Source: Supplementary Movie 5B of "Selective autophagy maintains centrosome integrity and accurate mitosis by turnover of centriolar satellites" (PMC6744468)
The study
The authors use siRNA to deplete autophagy proteins, such as ULK1 (an upstream autophagy regulator) or ATG7, in cultured human U2OS osteosarcoma cells, and test whether autophagy matters for centrosomes and cell division.

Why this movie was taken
It belongs to the long live recordings used to follow cells through mitosis and afterwards. The cells stably express histone H2B-GFP (green, chromatin) and mRFP-α-tubulin, but the red channel was not recorded, to limit light damage. Green is overlaid on a grey transmitted-light image (DIC according to the paper). Single panel, labelled siULK1: cells treated with siRNA against ULK1. Widefield microscope, 40x objective. The printed clock runs from -10 to 595 min; in the matching figure, times are given relative to nuclear envelope breakdown (NEBD), so 0 is presumably NEBD. 122 frames, which fits one every 5 min. Scale bar 10 µm. How part B differs from part A is not stated.

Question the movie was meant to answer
How does a cell depleted of ULK1 go through mitosis, how is its chromatin distributed, and what becomes of the cell or its daughters afterwards?

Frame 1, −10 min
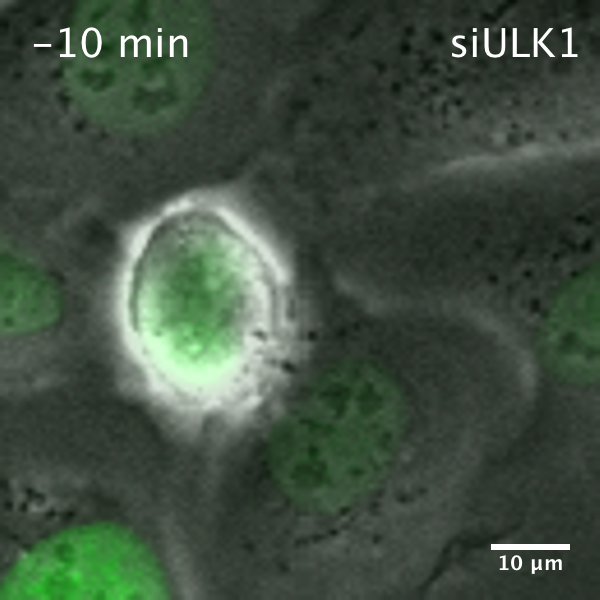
The cell at the centre is preparing to divide: it has already pulled in its edges and rounded up, while its chromatin still fills one indented, bean-shaped nucleus about 16 by 11 µm. Its strong refraction in transmitted light shows that it stands taller than its flat neighbours, which are in interphase, their nuclei broad, with nucleoli that show as dark spots mainly in transmitted light. The rounding cell's H2B-GFP signal is blurred because the nucleus rises out of focus, and it is brighter toward one end. Condensing chromosomes and dissolving nucleoli, as in prophase, are therefore likely but cannot be resolved. The clock, −10 min, fits a nuclear envelope about to break down.

Normally two centrosomes then organise a bipolar spindle, the chromosomes align on a plate, the checkpoint releases anaphase once kinetochores are attached, and cytokinesis gives two daughters with one nucleus each. ULK1 kinase helps start autophagy, which degrades cytoplasmic components. In mouse fibroblasts, silencing Ulk1 raised the share of cells with extra centrosomes, and autophagy degraded the centrosomal protein Cep63 (PMC5473638). If this holds in U2OS, a multipolar spindle could follow; this is the possibility under test. Tubulin was not recorded, so spindle poles must be inferred from the shape of the chromatin. Nothing abnormal can yet be attributed to the depletion, since rounding and condensation are ordinary steps of mitotic entry.

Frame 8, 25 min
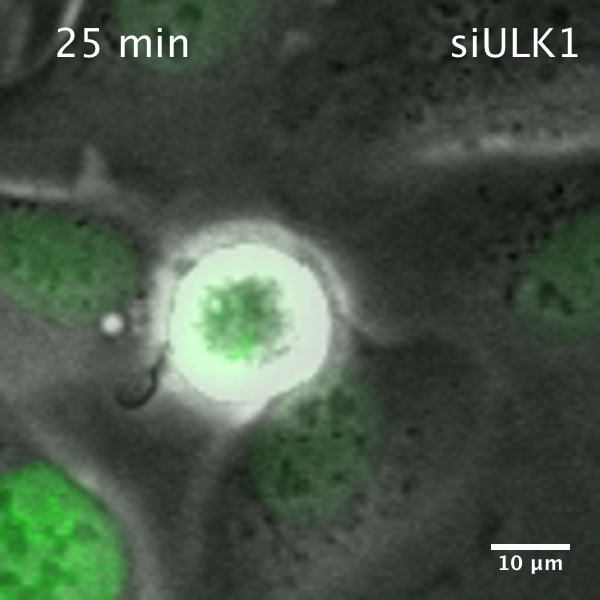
The cell has entered prometaphase. Between −10 and 10 min the indented nuclear outline is lost from the H2B signal, which supports reading clock 0 as nuclear envelope breakdown, and the spindle can now reach the chromosomes. Over the same minutes the body goes from oval to nearly circular, about 20 µm across; in mitotic cells generally, actomyosin tension in the cortex and internal pressure drive this rounding and make room for the spindle.

The chromosomes do not gather at once. From 5 to 20 min they stay as a broad, blurred mass about 15–17 by 11–13 µm, roughly triangular at 15 min, partly above the focal plane of this tall cell. By 25 min the signal is more compact and one short, bright bar appears toward one side, perhaps the first group of chromosomes caught in focus, but no plate spans the cell. The chromosomes may still be congressing, a plate may be lying face-on, or the poles may be disordered; without tubulin these cannot be separated. The small grey window in the whitened body is a property of the transmitted light and does not mark the extent of the chromatin. Neither anaphase nor furrowing has begun, and 25 min is not yet a delay, so no ULK1 effect can be claimed.

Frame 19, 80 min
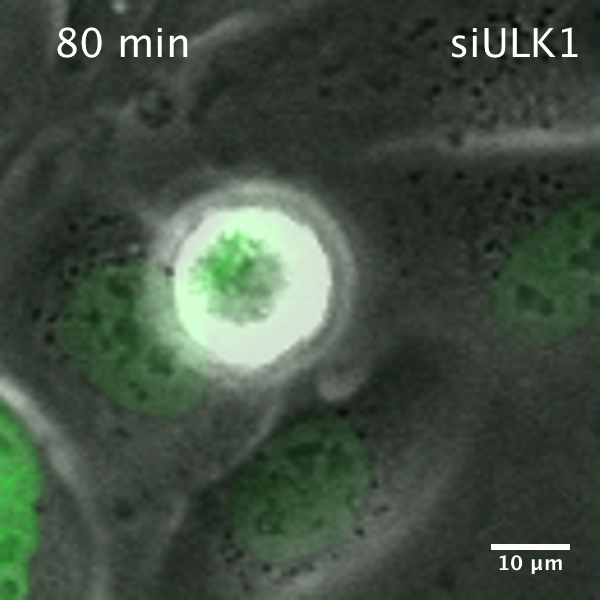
The cell is gathering its chromosomes into a plate but has not reached anaphase. From 30 to 45 min they form a broad cluster about 13 µm across. From 50 min the H2B signal draws into a crescent along one side of the round cell, and after loosening at 65–70 min it is a bar about 12 by 6 µm at 80 min. Microtubules are probably bringing most chromosomes to the spindle equator. A diffuse H2B haze spreads from the bar to one side only, so part of the chromatin may lie above or below focus, on a tilted plate or still unaligned.

The body stays round and about 20 µm across, with no separating chromatin sets and no furrow. A cell treated with control siRNA in the same study (Movie 4A) still holds its plate at 85 min and starts to separate its chromosomes at 90 min, so 80 min is not clearly slow here. Congression does look late, since that control shows a compact plate by about 55–65 min. Unattached or poorly attached kinetochores would keep the spindle checkpoint active, which blocks APC/C and preserves cyclin B and cohesin.

Neighbours stay in interphase and keep moving, one nucleus coming up against the rounded cell, so the field is not generally failing. Light damage remains possible, and nothing yet points to ULK1 loss.

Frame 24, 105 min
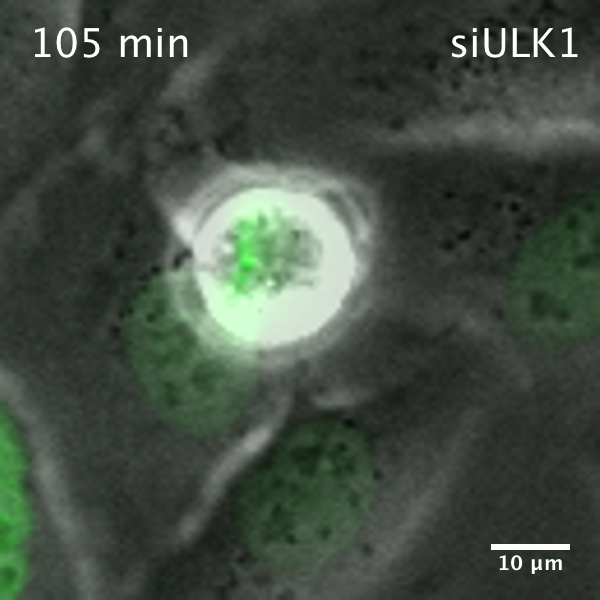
The cell tightens its chromosomes into a recognisable plate but stays in mitosis at 105 min. Between 85 and 105 min the H2B bar narrows from about 5.5 to under 4 µm at a length of 12–14 µm, and it lies off-centre, beaded along its length. This is probably a metaphase plate seen nearly edge-on, which makes a simple monopolar spindle unlikely. The grey zones on either side of the band, larger on one side, may be spindle regions, but they could also reflect uneven refraction. The H2B haze still spreads to one side of the bar, so some chromosomes may be out of focus or not yet aligned.

No chromatin sets separate and no furrow forms, so APC/C probably remains inhibited. The control-siRNA cell of Movie 4A has separated its chromosomes by 95 min, so this cell is now later than that one, though a single control does not give the normal spread. A few unattached kinetochores, perhaps on chromosomes in the haze, could sustain the checkpoint. Extra poles that have clustered could also give such a plate, and tubulin would be needed to tell. Whether ULK1 loss causes the delay stays open.

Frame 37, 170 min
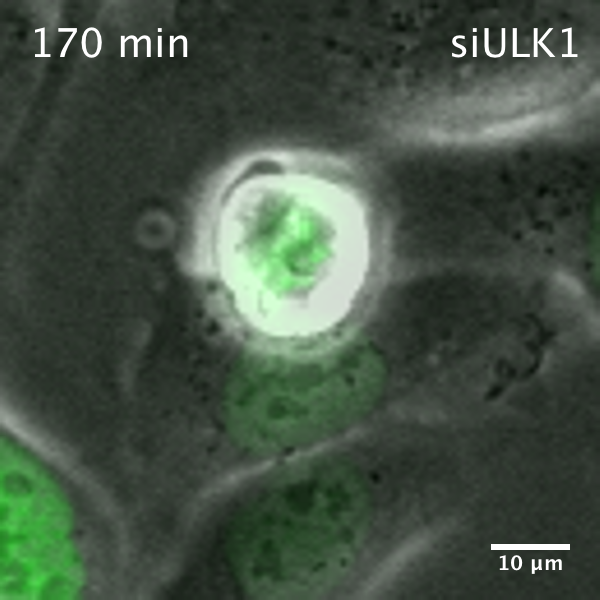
The cell completes its chromosome alignment, holds it, and then loses it without entering anaphase. From 115 to 150 min the H2B signal is a sharp, unbroken plate about 12–13.5 by 4 µm, and the haze beside it shrinks, so the last chromosomes have probably joined. The plate turns gradually but does not split. A grey zone on each side fits two spindle halves, though clustered extra poles could look the same.

From 155 min the plate loosens. It widens to about 5.5 µm at 155–160 min, and by 165–170 min it is a ragged mass about 13 by 8 µm, with clumps standing out from one face. The plate may have turned toward the viewer or a pole may have split off. In other human cells held at metaphase, partial loss of cohesion scatters chromosomes and centrioles can then separate into extra poles (PMC3149067); this could also explain the change, and it would not require surplus centrosomes from the start.

With no furrow and the cell still round at 170 min, mitosis has now lasted nearly twice as long as in the control-siRNA cell of Movie 4A, probably through continued or renewed checkpoint signalling. Small blisters come and go at the edge, without the sustained blebbing of apoptosis. ULK1 loss remains a plausible but untested cause.

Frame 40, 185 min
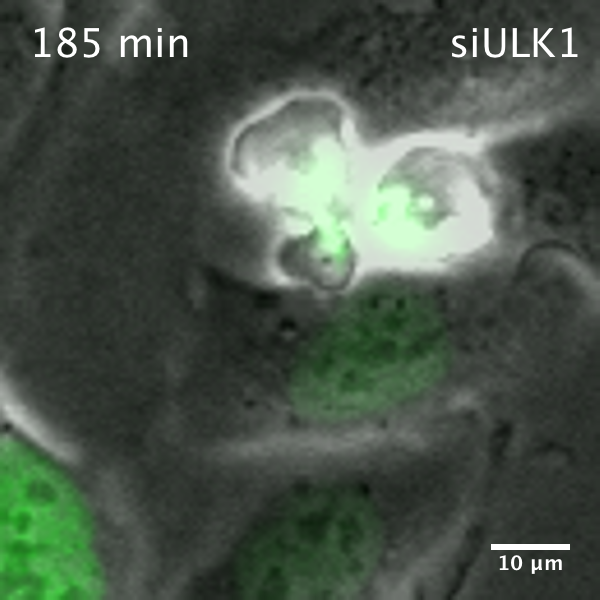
The cell abruptly leaves its long arrest and changes shape in three directions, probably a multipolar anaphase with furrowing. At 180 min it is still round with one mottled chromatin mass. By 185 min it is about 33 µm across and has two large lobes and a smaller one of about 9 µm, with deep indentations between them. One H2B mass lies in a large lobe, apart from an elongated mass that runs from the other large lobe into the small one.

Probably APC/C has become active, so separase cuts cohesin and falling Cdk1 activity lets RhoA drive cortical contraction. Three or more poles could pull chromatids apart unequally and set several furrows, which makes surplus or split poles more likely than before. However, the small lobe and the pale, thin-rimmed part of the large one could be blebs, from an unstable cortex in a two-way division or from onset of death. Separate daughters are not yet established, and tubulin is missing. The ULK1 link still needs controls.

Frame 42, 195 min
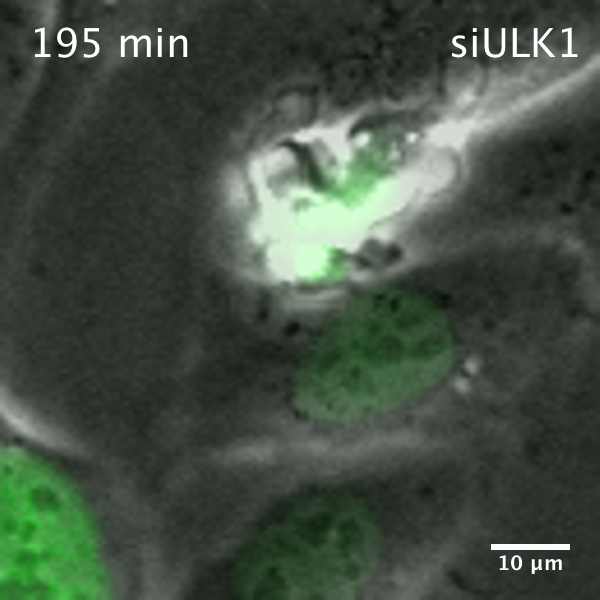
The cell's division is losing its clear outline: the lobes draw back together while the cortex blebs vigorously. At 190 min the chromatin is in three sets. The small lobe is a round body about 8 µm wide with a compact H2B mass, the neighbouring large lobe holds a second mass, and a faint, broad H2B haze fills the third lobe, probably chromatin well out of focus in a tall part of the cell. Three sets in three lobes strengthen the case for an unequal, multipolar segregation and make an empty bleb less likely.

By 195 min the indentations have largely gone. One crowded, refractile body carries thin-rimmed blisters, with an elongated H2B mass across its middle, a compact one near the former small lobe, and haze still beside them. Furrows may be regressing, perhaps because chromatin lies across them or the central spindle is disordered, or daughters may simply be pressed together. RhoA-driven contraction at mitotic exit can cause blebbing, but early apoptosis fits too. Fragmentation or respreading should decide; neighbours stay intact.

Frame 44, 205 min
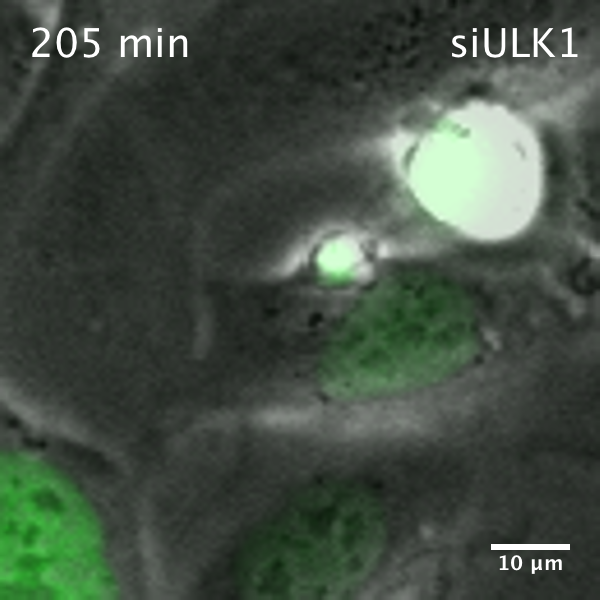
The cell breaks into two very unequal, chromatin-bearing parts. At 200 min it is still one crowded, blebbing body holding the central H2B mass and the compact one at its edge. By 205 min a smooth, round body about 17 µm across lies roughly 20 µm from a body of about 6 µm, which stays near the site of the compact mass and carries it as a condensed clump about 5.5 by 5 µm. The small lobe has therefore not been reabsorbed, so furrow regression was at most partial. No H2B strand is seen between the two, so any remaining link would be cytoplasmic or too thin to see.

Unequal cytokinesis after multipolar segregation could leave such a tiny daughter, probably with too few chromosomes to survive. Apoptotic fragmentation could equally shed a chromatin-filled body. The large part probably lost adhesion and recoiled along the fibre already anchoring that side. It holds an H2B mass about 13 by 9 µm inside a diffuse halo, so more than one chromatin set may be stacked at different heights within it. Its blebs have largely gone, as cortical contraction settles or as a dying cell rounds up. Respreading would favour survival. Neighbouring nuclei stay intact.

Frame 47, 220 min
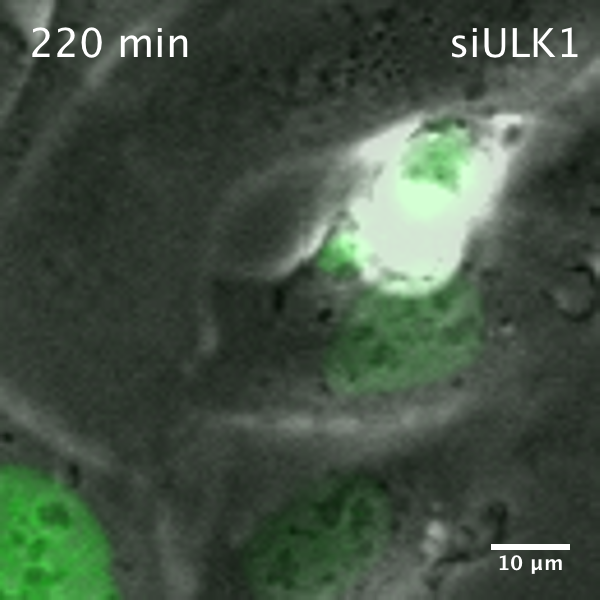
The larger cell product is regaining anchorage, so it looks more like a cell leaving mitosis than one dying. From 205 to 210 min it moves back toward the small body. By 215 min it has stretched to about 24 µm with two bulges, and by 220 min it is angular, with pointed corners that probably mark new adhesions and actin-driven spreading. Renewed blebbing or shrinkage is not evident, which weakens apoptosis, though its strong refraction shows it is still thick.

Its H2B signal forms one mottled mass, roughly 9 by 12 µm, in the part away from the small body. The other bulge is filled by a weak, diffuse H2B haze, several times stronger than outside the cell, so it probably holds chromatin of its own high above the focal plane; light scattered from the main mass could add to it. Two bulges, each with chromatin, could be two daughters lying against each other.

The small body keeps its H2B and now touches the larger one. They may be re-fusing, still joined by a bridge, or merely adjacent. The return makes my picture of recoil after lost adhesion incomplete: the two may have stayed tethered.

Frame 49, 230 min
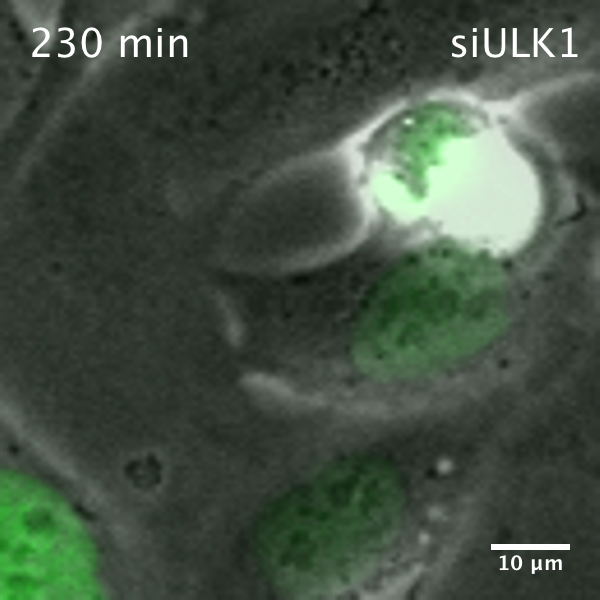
The cell's products are gathering back into one compact cluster, so the separation seen at 205 min now looks incomplete or reversible. The small chromatin-bearing body moves about 8 µm, most of it between 220 and 225 min, and its H2B centre goes from about 15 to 9 µm from the main mass. By 230 min the two signals abut. A surviving cytoplasmic bridge could have pulled it in as the cortex contracted, or membranes may be re-fusing after failed abscission. Engulfment or simple overlap would look similar.

The angular outline of 220 min rounds up again, to about 23 by 20 µm, so the spreading I inferred was not sustained; tapered strips still flank the body and may be its attachments or neighbours' edges. The chromatin-bearing side loses much of its glare, perhaps because it is thinning, while the other bulge stays strongly refractile. That bulge shows no compact mass, but the diffuse H2B haze persists in it, in keeping with out-of-focus chromatin in a tall, rounded daughter.

Without fresh blebbing or scattered chromatin fragments, death is not evident. Survival as one cell with several nuclei, or as two cells, remains possible but unproven.

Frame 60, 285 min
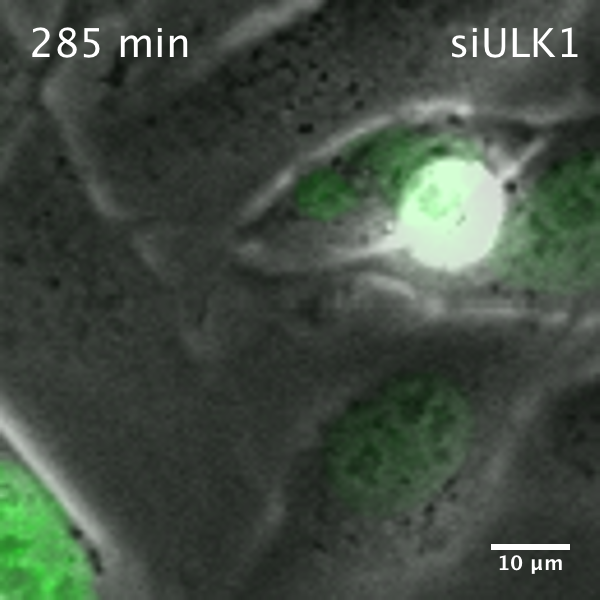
The cell's products are flattening out of mitosis unequally, and one now appears to have two nuclei. The chromatin-bearing side loses its glare, and from about 245–260 min the H2B patch that came from the small body resolves as a compact nucleus about 8 by 7 µm. Beside it lies a larger, irregular H2B mass about 14 by 12 µm, and from about 255 min a thin, dimmer lobe extends from it toward the small nucleus. By 285 min both sit within one tapered, spread outline, as expected if chromosomes decondensed and nuclear envelopes re-formed around separate groups. This supports multipolar segregation with incomplete or reversed cytokinesis, and weakens my suggestion that the small body was an apoptotic fragment.

The refractile bulge instead stays round, shrinking to about 13–14 µm. Its distinct outline makes a poorly adherent daughter likely, so the compact cluster at 230 min need not have been one cell. The large H2B mass continues beneath or within it and fades into a haze under its outer half, so chromatin of its own probably overlaps the flat cell's nucleus. It may be spreading late or dying, but it neither blebs nor fragments. Tubulin and controls are still needed to connect this outcome to centrosomes and ULK1.

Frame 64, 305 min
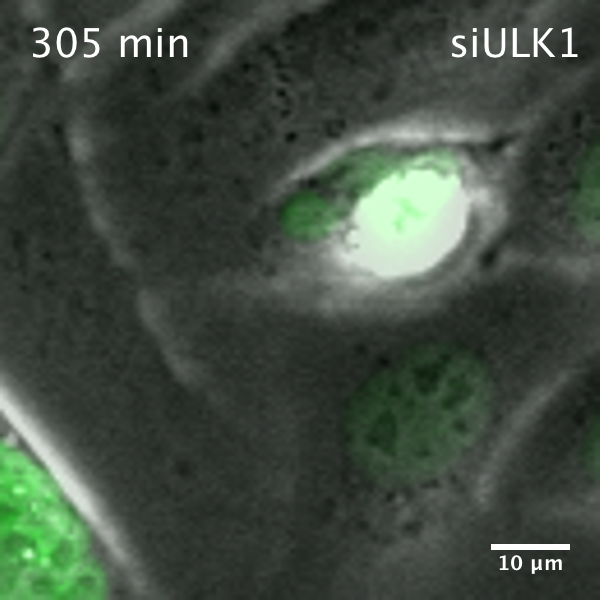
The cell's products survive with little change in their nuclei, while the refractile daughter starts to lose its round form. It stays nearly round until 295 min, then becomes angular, and by 305 min it is an oval about 17 by 12 µm whose centre lies nearer the small nucleus. A thin, less refractile rim now flanks its outer side. This may be early spreading, driven by new adhesions and actin protrusion, but the rim could belong to the flat cell beneath, and crowding could deform the body too. Its strong refraction shows that it is still thick, and it does not bleb or fragment.

The small nucleus remains compact and about 7 µm wide. The larger nucleus looks like a curved band only where the refractile body leaves it uncovered: its H2B signal is a broad, roughly triangular mass about 14 by 12 µm that runs under that body, with the thin lobe still pointing toward the small nucleus. The signal is brightest where the two overlap and fades into haze beyond, which makes a second nucleus at another height plausible. The adjoining neighbour moves away, giving the group more room. One binucleate cell plus a daughter remains my best guess.

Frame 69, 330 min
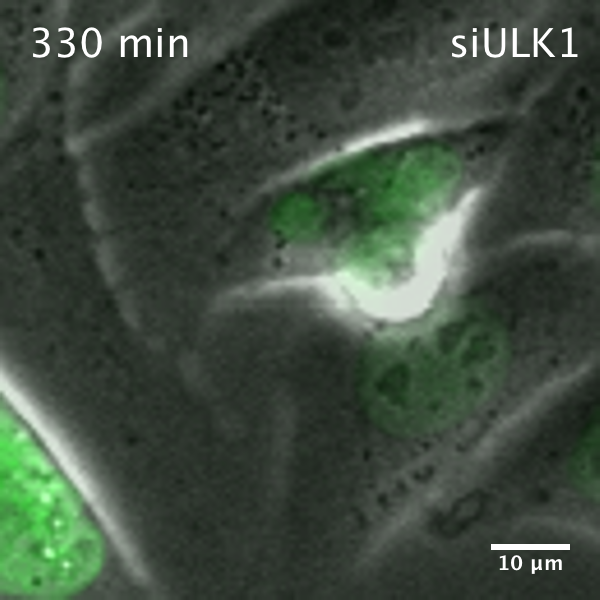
The cell is spreading out of its thick, rounded state, and a second large nucleus comes into view from within it. The refractile body thins from the side facing the nuclei, fastest between 315 and 320 min, and by 330 min only a thick crescent remains along the outer margin. Tapered edges now run from both ends of it, probably where new adhesions and actin protrusion stretch the cell flat.

The uncovered H2B signal spans about 22 by 16 µm. At 315–320 min it is one mass, brightest where its parts overlap; by 325–330 min a groove divides it into the larger nucleus, with its thin lobe, and a second one inside the former refractile body, which comes into focus as that body flattens. The small nucleus stays separate. Such nuclei fit envelopes re-forming around three unequal chromosome groups after multipolar segregation.

A nucleus of its own in the refractile body favours a separate daughter, though no border is yet visible and the thick part of a single multinucleate cell could look the same. Continued flattening without blebbing favours survival for now; ULK1's role still needs controls.

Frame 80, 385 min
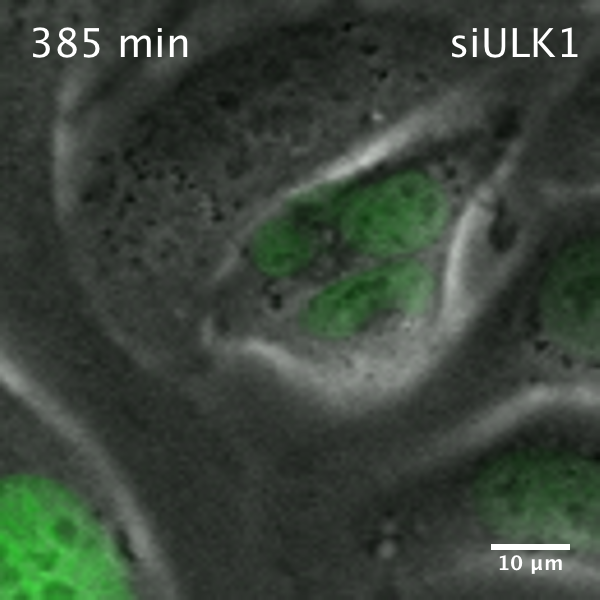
The cell's products have now flattened into interphase form, with three nuclei of unequal size. By 340 min the refractile crescent has thinned to a rim, and from 360 min a broad, pale sheet spreads beyond it, probably an actin-driven lamella, as the neighbour's nucleus moves away. The nuclei are an oval one about 13 by 10 µm, a kidney-shaped one about 16–18 µm long, and the small one of about 8 µm. The oval nucleus also keeps its dim lobe, which reaches along the cell edge toward the small nucleus, and faint H2B lies between them; trailing chromosomes enclosed in a nuclear neck would give this shape.

A thin pale line, clearest from 375 min, runs between the oval and kidney-shaped nuclei, with lighter cytoplasm on the latter's side. It may be a cell border, which favours one binucleate daughter plus one mononucleate daughter; a single trinucleate cell is not excluded. The kidney's hollow holds granular cytoplasm, perhaps the centrosome and Golgi region.

Three chromatin groups fit tripolar segregation with partly failed cytokinesis. Decondensed nuclei and spreading argue for survival so far; ULK1's part remains unproven.

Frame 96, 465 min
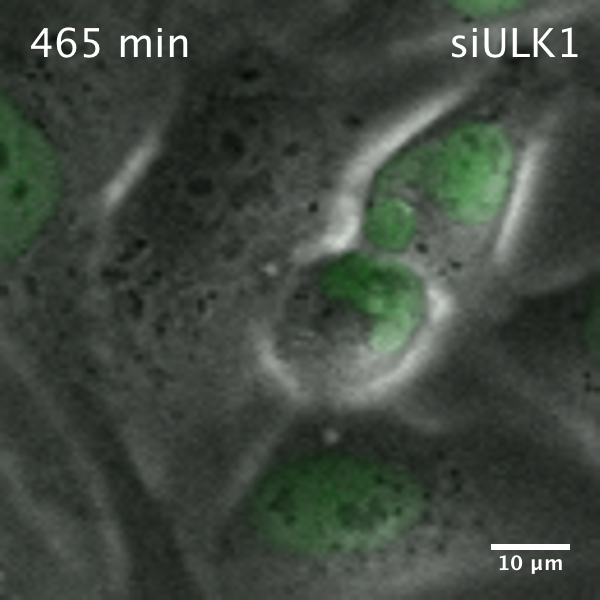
The cell's products now separate into two bodies with unequal nuclear content, strongly favouring a binucleate daughter plus a mononucleate one over a single trinucleate cell. From 425 min a notch marks the border I suspected at 385 min, and by 465 min indentations on both sides set the oval and small nuclei apart from the kidney-shaped one. A thin bridge could still join them. The lobe of the oval nucleus curves toward the small nucleus and ends within about 1 µm of it, so the two may once have been linked by trailing chromatin. By about 405 min, when all three can be measured apart, H2B is shared unequally: nearly half in the oval nucleus with its lobe, a little over a third in the kidney-shaped one and about 15% in the small one.

The mononucleate daughter withdraws its lamella and, after 440 min, its pointed corner, rounding to about 22 by 19 µm while its nucleus curves further. Actomyosin contraction with weakening adhesion probably drives this. Refractile granules at the nucleus from 425 to 450 min, mostly gone by 465, may be vesicles. Stress or early death is possible, but H2B shows no fragmentation. Crowding or migration could also explain the rounding.

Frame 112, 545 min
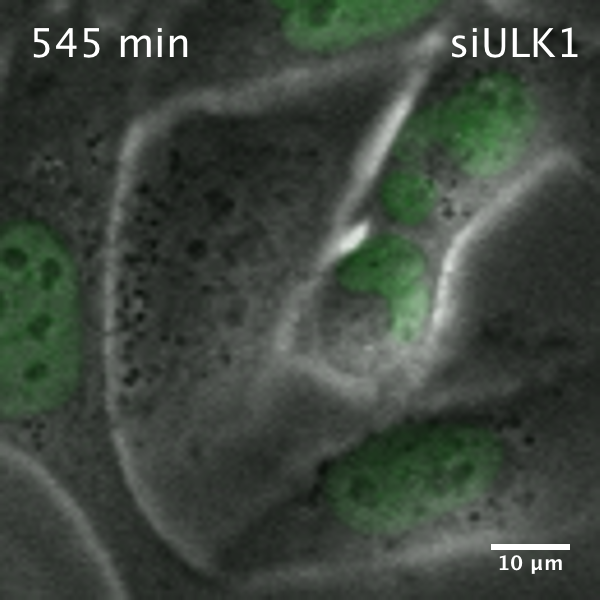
The cell's products survive side by side, and the mononucleate daughter stops rounding, which weakens my suggestion of early death. It regains a corner by 520 min and stays angular, about 20 µm across, at 545 min, probably by rebuilding adhesions. Its nucleus keeps its deep hollow, and neither blebbing nor chromatin fragmentation appears.

The binucleate part becomes a narrower, straighter strip, perhaps from actomyosin tension or crowding. A refractile ridge crosses the gap between the small and kidney-shaped nuclei, as a cell border would, and it recurs: at 485 min, at 520 min and again at 535–540 min. By 545 min it is distinct on one side only, while the opposite margin runs smoothly past both parts. Because it returns in the same place, two tightly apposed daughters are likely, though a bridge or partial fusion is possible.

The oval nucleus keeps its faint extension toward the small nucleus, continuous with it through a neck, so this is a thin nuclear lobe rather than overlap. These stable, unequal nuclei fit interphase after multipolar missegregation, possibly with aneuploidy; H2B cannot show chromosome number or ULK1 causation.

